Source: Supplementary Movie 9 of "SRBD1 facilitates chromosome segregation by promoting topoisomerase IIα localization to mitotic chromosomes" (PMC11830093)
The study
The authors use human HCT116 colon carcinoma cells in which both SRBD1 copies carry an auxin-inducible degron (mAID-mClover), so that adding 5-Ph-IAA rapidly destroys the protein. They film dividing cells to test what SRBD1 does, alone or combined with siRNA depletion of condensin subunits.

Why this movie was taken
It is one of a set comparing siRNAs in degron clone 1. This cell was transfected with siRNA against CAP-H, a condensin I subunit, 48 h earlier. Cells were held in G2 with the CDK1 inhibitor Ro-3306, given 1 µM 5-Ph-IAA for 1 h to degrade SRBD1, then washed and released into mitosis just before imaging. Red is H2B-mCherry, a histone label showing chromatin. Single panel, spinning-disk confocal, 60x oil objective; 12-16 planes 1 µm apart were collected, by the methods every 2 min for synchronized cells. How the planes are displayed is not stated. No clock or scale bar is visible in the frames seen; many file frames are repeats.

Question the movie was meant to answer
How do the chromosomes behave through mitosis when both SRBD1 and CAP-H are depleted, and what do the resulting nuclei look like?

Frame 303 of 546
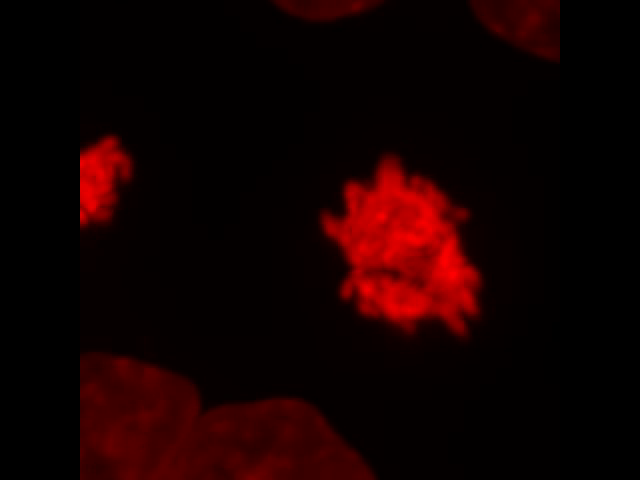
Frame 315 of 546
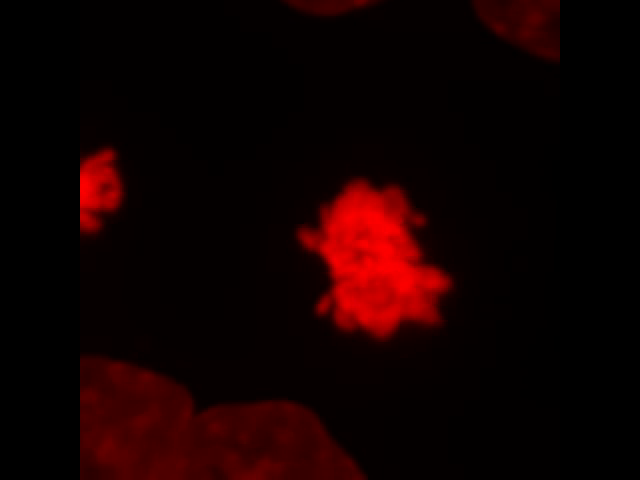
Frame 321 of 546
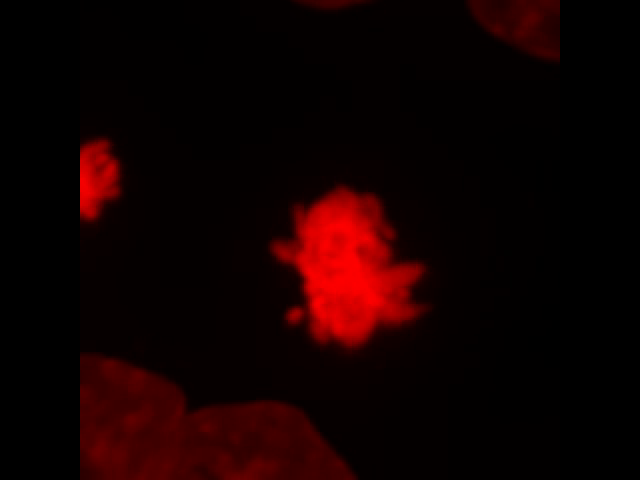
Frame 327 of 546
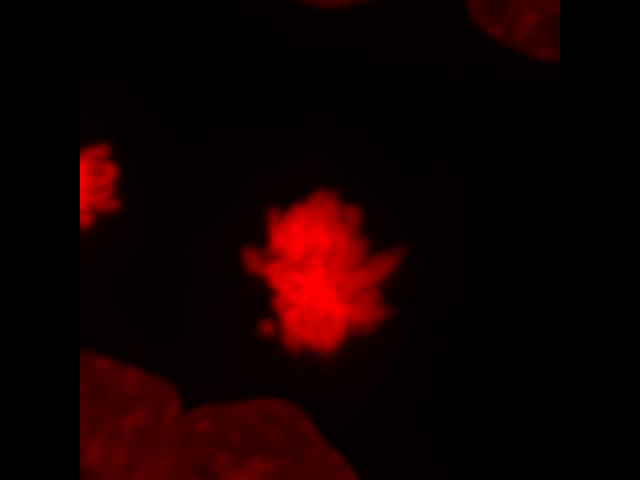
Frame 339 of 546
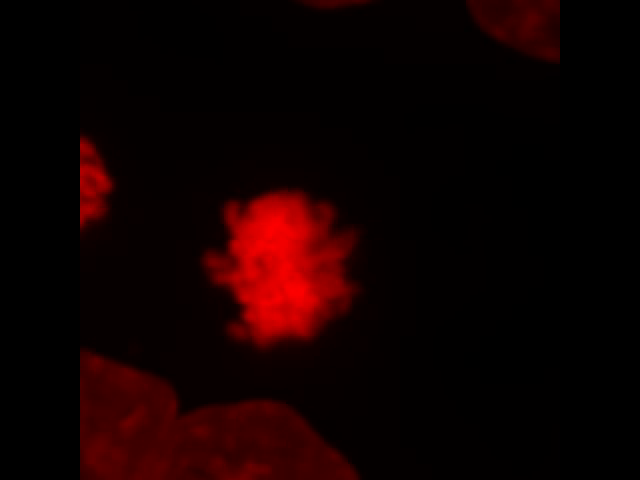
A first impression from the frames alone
Chromosomes loosen, then reach their tightest packing although the sisters never part. Frames: thick rods give way to fine strands in a swollen disc (278-294). The disc then contracts into the smallest, brightest mass of the movie (315-327), brighter than the earlier plate, and fades later. Established: normal chromatids become most compact during anaphase, while they separate. Inference: the anaphase compaction programme is driven by the cell-cycle switch and does not need physical separation or, if depletion worked, condensin I and SRBD1. The order is informative: relaxation on probable cohesin loss comes first, active shortening second. An alternative is that spindle forces squeeze linked sisters together, or that the disc turns edge-on and looks brighter.

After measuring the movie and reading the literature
Failed chromosome separation passes through normal anaphase stages
When tangled chromosomes try and fail to separate, the plate first breaks into thin strands and then draws together into a small bright clump; one healthy cell in the same study shows the same strand stage and a similar shortening, so the sequence looks like ordinary anaphase without lasting separation.

Several tests that the strong claim needs are missing: 3D volume, single-chromatid length, cell-cycle and spindle markers, and proof that CAP-H was lost in this cell. What follows rests on one cell per movie.

A cell lacking SRBD1, treated with CAP-H siRNA, tries to divide and fails. The first reader saw its chromosomes loosen, then pack more tightly than in metaphase. The sequence is real. Against eight metaphase timepoints the mass swells 14% and dims 9% at frames 286-298; by 316-328 it is 15% smaller and 15% brighter than the plate, then fades. Neighbouring nuclei barely change. Rotation alone is unlikely: the longest diameter, which a circular disc keeps from every viewpoint, falls from 218 to 164 pixels.

The first step is most likely the start of anaphase, not relaxation. Thick rods give way to thinner parallel strands, with width falling from about 10 to 8 pixels. The control does this too: its plate opens into a basket of strands, area 1.39 times metaphase, width 10 to 7.5, and parts into two about 4 min after its widest. Swelling comes first in 4 of 5 other cells; strand narrowing is slight or absent in Movie 8. These are probably single chromatids after cohesin is cut (inference), so 'never part' is too strong.

The second step is partly ordinary. The long axis shortens in all six cells, to 0.75 in the control and 0.69-0.86 in the failing ones, this cell 0.70. The control value, however, is for one separated plate. Area falls below metaphase in only 3 of 6 (this cell 0.82, Movies 6 and 8 0.81 and 0.96), so the extra contraction is variable. Brightness exceeds metaphase in the four collapsing cells (1.05, 1.07, 1.18, 1.27) and not in the two whose sets part (1.00, 0.97). Overlap of sister sets in the projection is the simplest reading, though clipping in the control weakens the comparison.

So the modest idea, that anaphase changes start and run without completed separation, is supported in these cells. True chromatin compaction independent of separation, SRBD1 and condensin I is not shown. Spindle collapse and clustering at mitotic exit remain open.

The paper describes brief pulling, collapse and decondensation and prints these stages in Fig. 7a beside the control. Only the measurement is added. Anaphase shortening is known, although volume electron microscopy finds no density increase, and topo II-depleted fly cells exit mitosis on time with undivided sisters. Worth: low.

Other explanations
1. Rotation alone (about 5%). For: area and brightness depend on view. Against: a rigid circular disc keeps its longest projected diameter, which falls 218 to 164 px, and rods narrow to strands. A non-circular plate would weaken this.
2. Focus, bleaching, rescaling (about 2%). Against: neighbours drift slowly, summed signal flat. Clipping hides part of the peak rather than creating it.
3. Spindle recoil pulls linked sisters together (about 50% as a contributor). For: the paper reports poles pulled together as masses collapse. Against as sole cause: the long axis also shortens in the control. Untested here, no spindle marker.
4. Chromosome clustering at mitotic exit, for example by Ki-67 (about 40% as a contributor). For: outlines fuse after about 303 (texture 0.016 to 0.007); known process. Untested here.
5. True density rise independent of separation, SRBD1 and condensin I (first reader; about 15%). For: smaller and brighter in the main cell. Against: area below metaphase in only 3 of 6 cells, volume unmeasurable, CAP-H loss unverified, volume EM finds no rise in anaphase.
Rivals 3 and 4 can act together with the best explanation.

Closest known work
NEAREST: PMC11830093 (opened; source). Same cell and sequence described and printed; what is left as new is only the size and brightness measurement.
PMC6028534 (opened in passages): human cells, total chromatid length about 1,150 microns in metaphase to 925 in anaphase; same direction, but normal segregation and condensin I present.
PMC11346515 (opened in passages): volume EM, RPE1. Summarises Mora-Bermudez 2007 and Lleres 2009 (tightest in anaphase), but itself finds volume constant in early anaphase (145, 142 versus 140 cubic microns) then rising (164, 196): the premise is disputed.
PMC2525683 (opened in passages): topo II-depleted fly cells degrade cohesin and exit mitosis on time without centromere disjunction; compaction not the readout.
PMC8786303 (opened in passages): Ki-67 review, clustering at mitotic exit including drug-forced exit.
PMC2938479 (abstract only): budding yeast stretching and condensin-promoted recoil.
Mora-Bermudez 2007 itself was not opened; its condensin independence is recalled and only a lead.

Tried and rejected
Mean intensity as density: rejected, the channel clips and summed signal is not additive. Dimming or rescaling: rejected by neighbours. Rigid rotation: disfavoured. CAP-H-specific effect: not supported, since Movie 6 (no siRNA) shows as much contraction and more brightening (0.81, 1.27), but Movies 3 and 8 show less, and n = 1 per condition. Ridge width: clear in the main movie and Movies 7, 3 and 10, slight or absent in 8, not measured in 6. Left-edge mitotic cell as brightness standard: unusable, cut by the frame. Movie 6 was asynchronous (3-4 min steps) but drawn at 2 min in a check, so not used for timing. Anaphase onset was set by eye. Movies 1, 2, 4, 5, 11 not opened (limit of five). All 40 calls were used, so no further test could be run after the check.

